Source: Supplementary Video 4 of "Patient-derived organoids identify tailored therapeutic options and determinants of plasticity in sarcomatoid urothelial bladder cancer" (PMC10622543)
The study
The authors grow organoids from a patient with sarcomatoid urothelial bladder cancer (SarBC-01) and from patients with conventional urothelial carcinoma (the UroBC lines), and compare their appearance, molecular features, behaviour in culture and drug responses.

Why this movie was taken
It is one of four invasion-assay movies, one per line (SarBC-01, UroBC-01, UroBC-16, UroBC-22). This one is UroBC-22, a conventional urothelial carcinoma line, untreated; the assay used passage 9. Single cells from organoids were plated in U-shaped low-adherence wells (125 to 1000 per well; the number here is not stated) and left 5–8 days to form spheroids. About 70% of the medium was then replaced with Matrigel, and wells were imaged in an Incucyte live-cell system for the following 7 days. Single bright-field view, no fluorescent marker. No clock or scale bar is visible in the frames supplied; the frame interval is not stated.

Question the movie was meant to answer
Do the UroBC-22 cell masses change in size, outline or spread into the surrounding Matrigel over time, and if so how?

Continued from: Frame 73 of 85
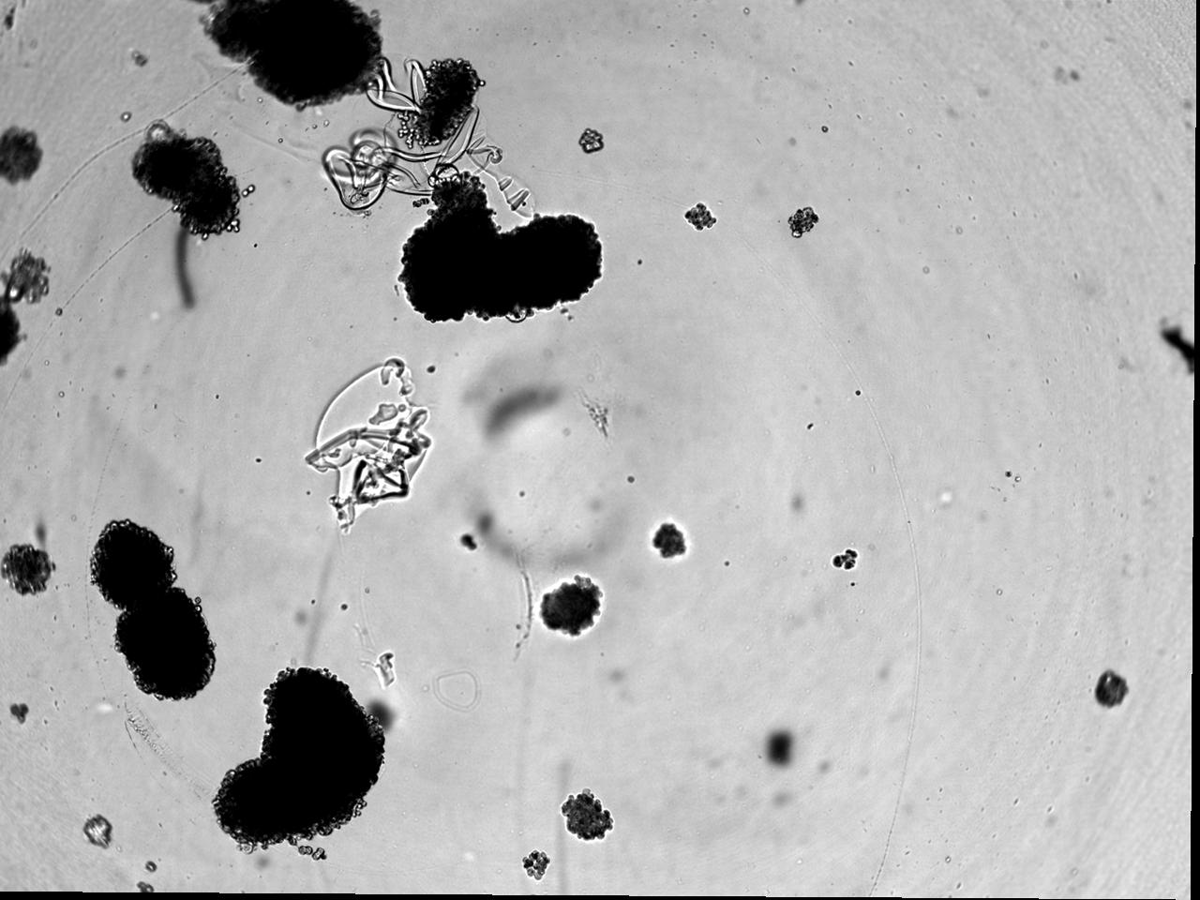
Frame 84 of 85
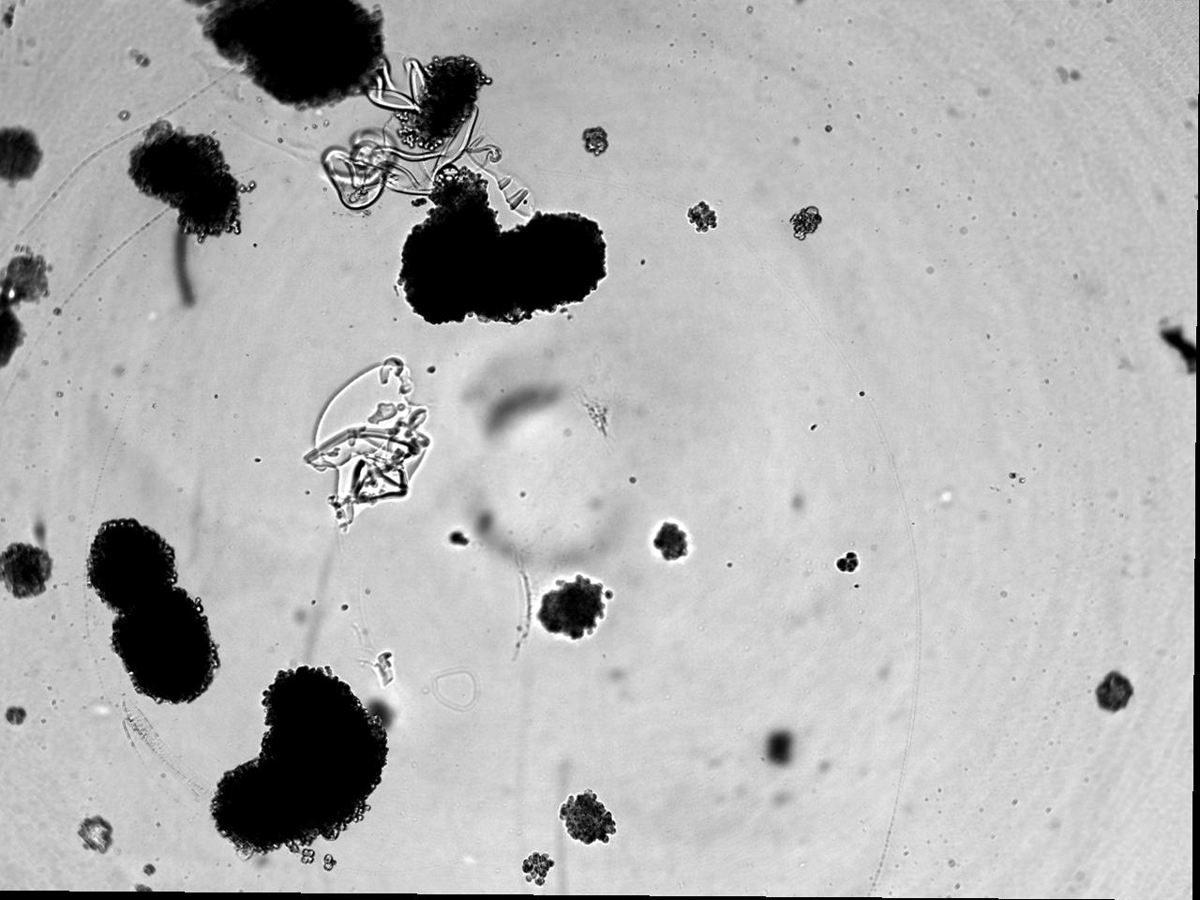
UroBC-22 ends the assay as it began, as cohesive masses, now larger, with only a handful of cells outside them. The bar and crescent add another 3–4% in width and the ovals about 5%, fitting continued division with daughters retained. The ovals' pinched neck and the crescent's notch last to the end, so adhesion joins neighbours without erasing the shapes of whole masses.

The presumed descendants of the lone cell draw together: separate lobes become a tighter knot of about four, probably because cell–cell contacts broaden. Its area hardly changes, so cell number cannot be read as rising here.

Below the crescent, one detached pair becomes a four-lobed group within a few frames, probably because both cells divide, so these cells are probably alive and capable of founding colonies. Both groups stay round and move slightly farther away. A rounded cell also emerges from the cluster at the well centre and comes to lie just outside its edge.

The small colony left of the well-centre clusters shifts about another cell diameter outward as an intact group, while nearby bodies hardly move. That is more than shared gel movement; collective migration and pushing by something out of focus both remain possible. No spindle cells or long strands enter the Matrigel: in this well, spread is mainly expansive growth with minor detachment.

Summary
UroBC-22 carcinoma cells behave as an adhesive, growing tissue: cells probably divide, most daughters stay attached, and each mass pushes outward into the Matrigel. If 85 frames evenly span seven days, one frame is about two hours. Early on (frames 1–7) the masses keep their shapes, and shared outward shifts suggest gel movement. By frame 18 (about day 1.4) growth is plain. The two ovals touch by frame 29 and share a broader, still pinched neck by frame 62 (about day 5). Two isolated cells appear to divide, near frames 24 and 39, and each gains a further lobe about two days later. By frame 84 (about day 7) the bar and crescent are about 50% wider, the ovals roughly 75–95%, and the clusters near and below the well centre more than twice as wide. Growth of the bar slows in both percentage and absolute terms, and the crescent's notch persists. A short chain of rounded cells extends from the crescent by frame 51, detaches around frames 63–67 and splits into small groups, one of which probably divides by frame 81. Dark interiors hide any lumen or dead core.

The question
The movie answers clearly for this well: the masses enlarge and show no overt invasion. Frames 1, 18, 40, 62 and 84 show steady expansion. Outlines broaden, gaps close and neighbours join, but overall forms persist; edges stay knobbly, without long strands, spindle cells or leading tips. Spread is mainly expansive growth, with minor detachment of a few rounded cells (frames 51–84). In the study's SarBC-01 movie, by contrast, branched projections radiate from the mass in the first frame and thin, elongated cells lie apart later. The movie answers only partly how growth happens. Division is supported by the isolated cells' changes (frames 24–81), but bright field cannot separate it from swelling in large masses. Thin protrusions or out-of-focus cells could be missed, and one well cannot represent the line.

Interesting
Small clusters grow proportionally faster, but the large masses add more absolute width, so neither equal growth of every cell nor one surface layer of fixed thickness fits all sizes. The bar's gain per interval falls by more than half between frames 7–18 and 73–84. In other spheroids, division concentrates at the nutrient-rich boundary and the centre may die (PMC7455028). Confident of the slowing, unsure of the cause; EdU pulses, hypoxia and cell-death staining on sections would test it.

Masses join without erasing their shapes: the ovals' neck lasts to the end, and the crescent's notch keeps almost the same depth while the mass grows around it. Cells may be too tightly packed to rearrange, or the gel may resist reshaping. Confident of the persistence, not the cause; labelled nuclei, softer gels, and myosin or E-cadherin inhibition could separate these.

Isolated cells and detached groups behave differently. Lone cells start dividing at different times; one colony then shifts about two cell diameters as a unit, and cells detached from the crescent probably divide outside it. Loose edges could thus seed satellites without spindle-cell invasion, though growth pressure or gel movement may help carry them. Moderately confident of division, weakly of active movement; nuclear-labelled, viability-stained tracking with beads in the gel would test it.

